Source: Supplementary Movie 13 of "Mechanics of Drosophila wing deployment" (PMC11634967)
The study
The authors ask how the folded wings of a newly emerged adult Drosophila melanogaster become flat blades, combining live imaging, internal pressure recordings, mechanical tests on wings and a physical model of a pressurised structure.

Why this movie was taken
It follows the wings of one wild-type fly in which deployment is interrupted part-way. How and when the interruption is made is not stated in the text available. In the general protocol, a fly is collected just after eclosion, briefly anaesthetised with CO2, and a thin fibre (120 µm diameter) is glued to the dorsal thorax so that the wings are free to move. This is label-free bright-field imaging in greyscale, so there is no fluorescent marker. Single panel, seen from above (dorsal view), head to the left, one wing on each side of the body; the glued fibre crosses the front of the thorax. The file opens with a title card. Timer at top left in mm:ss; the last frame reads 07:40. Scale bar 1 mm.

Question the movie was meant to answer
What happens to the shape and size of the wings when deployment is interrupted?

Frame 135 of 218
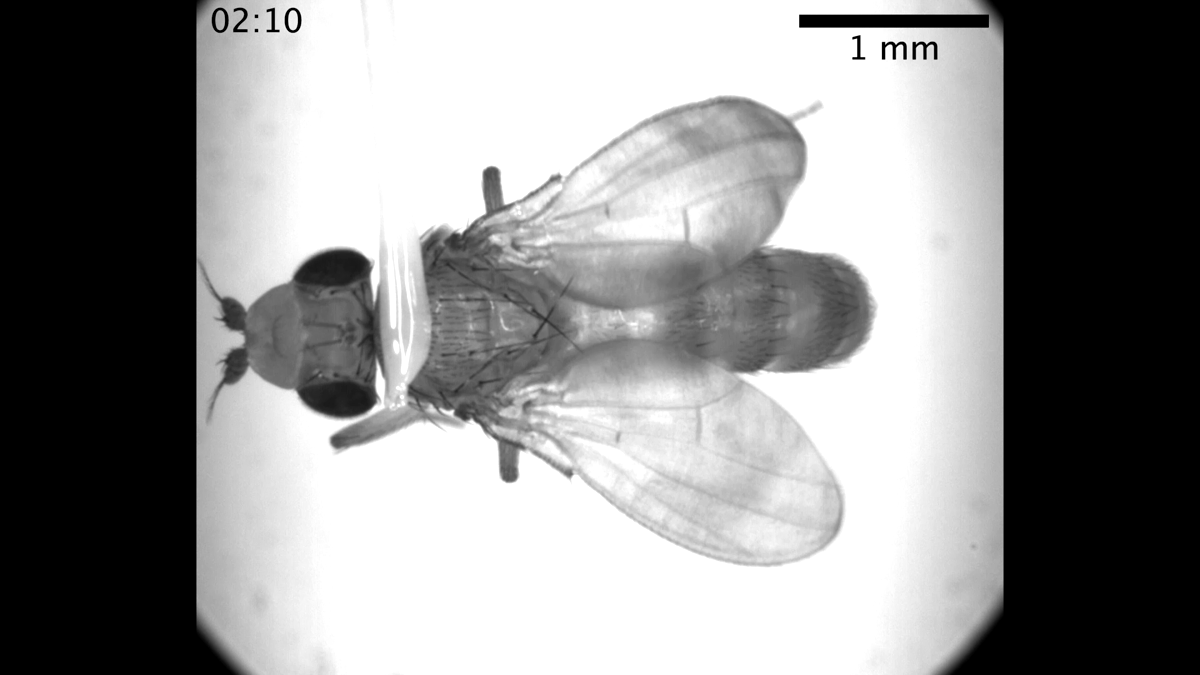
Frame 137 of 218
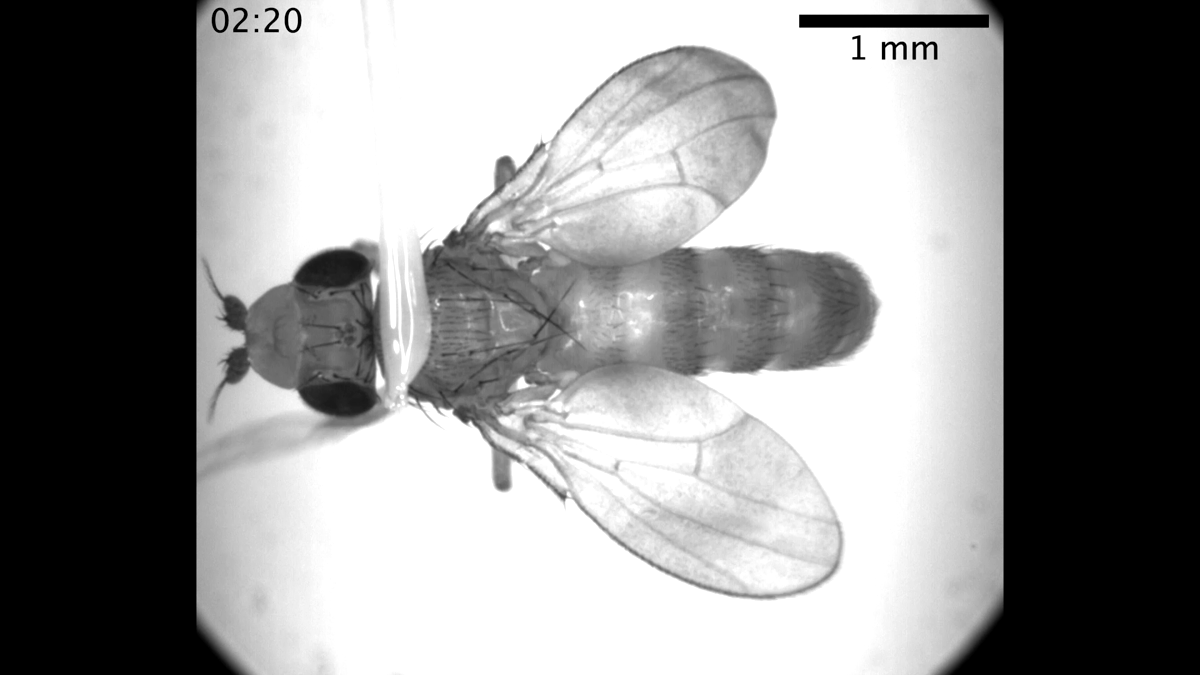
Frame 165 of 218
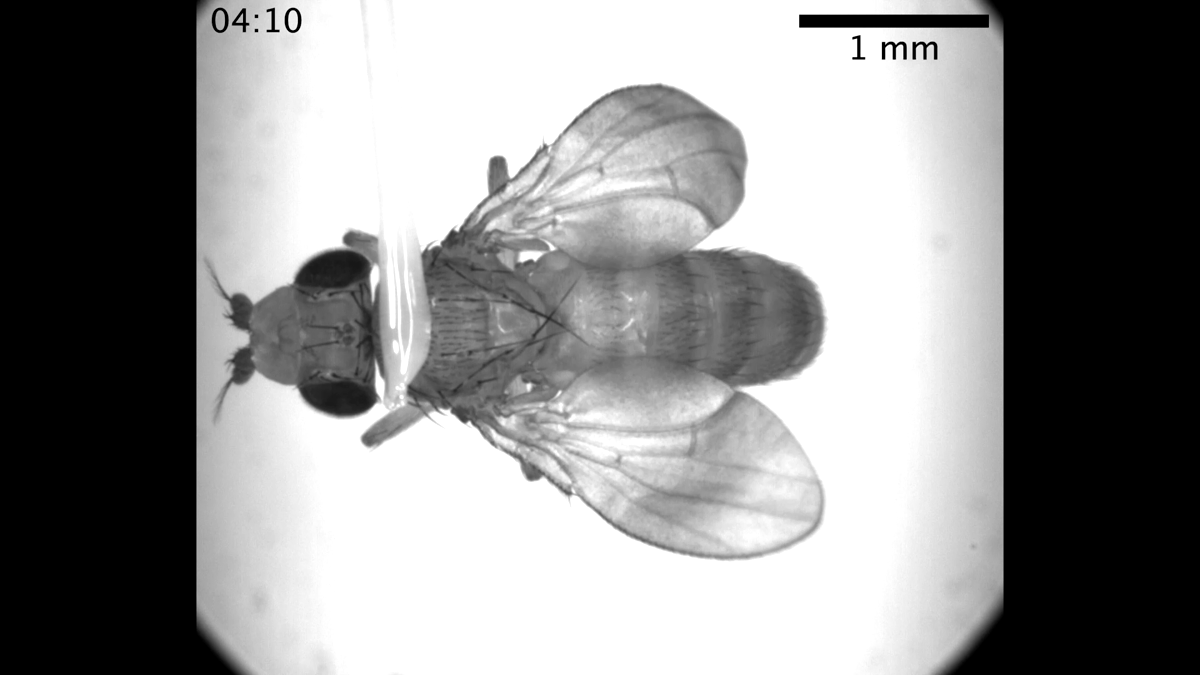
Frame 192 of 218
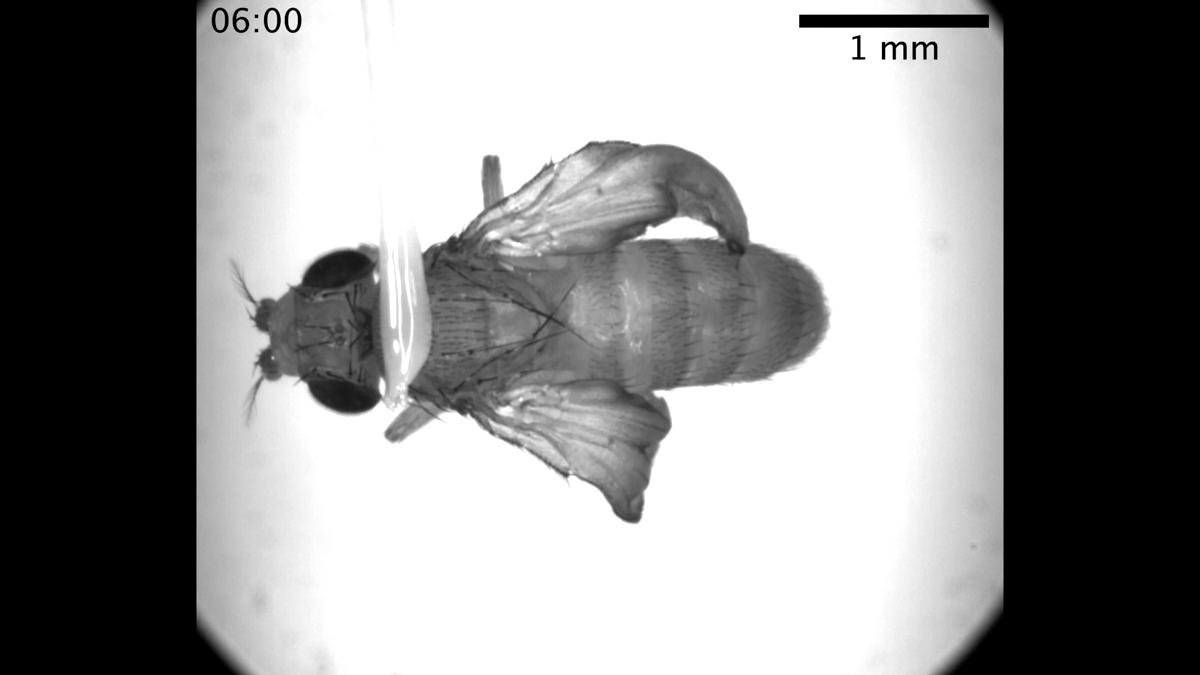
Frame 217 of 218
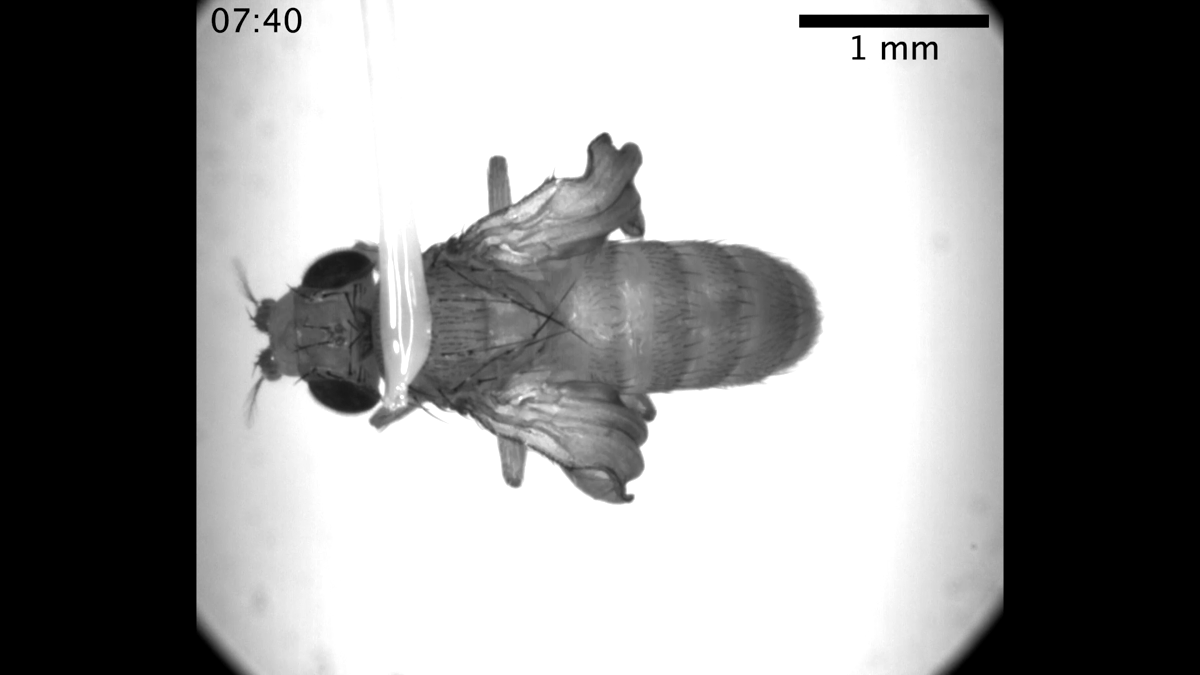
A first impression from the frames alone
The right distal blade re-emerges long but narrow, as a curled strap. Seen: after 05:40 the hidden distal right wing swings out as a dark, smooth, curved strap. It nearly regains its former reach but is only a fraction of the open blade's width, and it bends toward the abdomen somewhat like the hooked tip at 00:00. It keeps this form until it kinks and tucks later. Inference: the distal blade loses apparent width far more readily than length. Longitudinal veins probably resist shortening while the membrane between them pleats or recoils. Edge-on tilt or simple rolling could give the same outline.

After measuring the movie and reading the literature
Deflating fly wing folds lengthwise into a strap
When one fly stopped inflating its new wings, the far half of one of its two wings briefly reappeared at nearly its full reach but about half its open width, most likely because the soft blade folds back along lengthwise creases, as the authors already describe in general terms.

A newly emerged fly inflates its folded wings with blood pressure. In this movie the inflation fails: both wings open by about 02:30, then fold up again. The first reader noticed that the far half of the right wing, hidden at 05:40, returns as a long, narrow, curved strap.

The deciding test, a side view or 3D image of a retracting wing, cannot be run: there is one camera and one such fly, and none of five other movies opened shows a wild-type retraction.

The strap is real, but it is one event in 1 of 2 wings; the left wing tucks under without one. It is absent at 05:40 and fully out at 05:50. With one picture every 10 s, the flip itself is unseen. Notch-to-tip reach returns to 208 px, against 206-219 px open and 93 px folded. Matched by distance from the tip, the strap is 47-83 px wide where the open wing was 84-177 px, about half, falling to about 0.4 by 06:20. The form lasts 20-30 s; by 06:30 it has kinked.

The likeliest cause is ordinary: a soft, unpressurised blade falls back into lengthwise creases while still spanning most of its length, then bends across. What is seen is overlapping layers, a scalloped free edge and a turned-in front strip, and vein lines close together near the base. What is untested is the cause, and any role for veins. The strap is darker than the open blade, but any collapse would do that. A lengthwise distance near the base shrinks about 11%; no chordwise match could be measured.

Tilt speaks against a strong reading. In the Curly mutant a similar strap from above is a broad curled blade from the side, and a normal deploying wing bends downwards. Half-width could be largely projection.

The authors already say that pressure fell and that the wings fold back imperfectly along longitudinal and marginal folds. Supplementary Fig. 8a and Response Fig. 5 both show the strap at 07:20. Honeybee wings are known to be far stiffer along than across. What remains is one measurement: at similar reach, the closing blade is about 0.6 times as wide as the opening one, in one wing from one angle. I score it low.

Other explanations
(1) A broad blade seen obliquely or simply rolled, about 0.2. For: in the Curly fly (Movie 12) the top view shows a similar narrow curved strap while the side view shows a broad curled blade; in Movie 1 the side view shows the deploying blade hanging ventrally as a narrow curve; a half-width outline needs only moderate tilt or rolling. Against: layers and a scalloped edge inside the strap. Not excluded, and very likely contributes.
(2) In-plane recoil of membrane greater across than along, about 0.07. For: notch to anterior crossvein shortens only about 11% (56 to 49-50 px, f142 to f187-f195; hand-picked, about 2 px error). Against: no matching chordwise loss could be measured near the base; the paper reports isotropic expansion and assumes isotropic elasticity. Tilt could also cause the 11%.
(3) Leg or active wing movement shaping the strap, about 0.03 as sole cause. For: the flip falls in one 10 s step in which both wings change. Against: the form holds 20-30 s with no leg seen attached. A movement could have released the tucked tip; unresolved.

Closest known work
PMC11634967 (opened; searched passages, supplements and figures): nearest. Same fly; reports refolding along longitudinal and marginal folds and pictures the strap. Left as new: only a width/length measurement and the timing of one event.
PMC5450314 (opened): mature honeybee forewings are two orders of magnitude stiffer in spanwise than chordwise bending, from corrugation, leading-edge vein and resilin patches. Same principle; differs in being a hardened wing of another insect, with no deflation.
PMC10113369 (opened): cicada wings expand isometrically in span and chord; says no collapse occurs when fluid leaves; no interruption studied.
PMC6361194 and PMC5225594 (listings only, not opened): stiffness of adult fly wings; Drosophila wings that fail to expand.

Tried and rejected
Darkness as a test of folding against recoil: undecided, background saturated and any material-conserving collapse darkens the blade. Ring widths with hole filling: invalid for f190-f210 because the strap merges with the abdomen; repeated without filling, where in turn open-wing values fail because bright membrane drops out, so each is used only where valid. Fixed-column widths: overstated narrowing at f197. Contours at threshold 180: fail on open wings. Silhouette area: confounded by tip tucking (11154 to 16733 px between f187 and f190). Left wing as replicate: negative. Posterior crossvein and chordwise landmarks: not reliably visible in strap frames. Movies 1, 5, 6 for retraction: none seen.

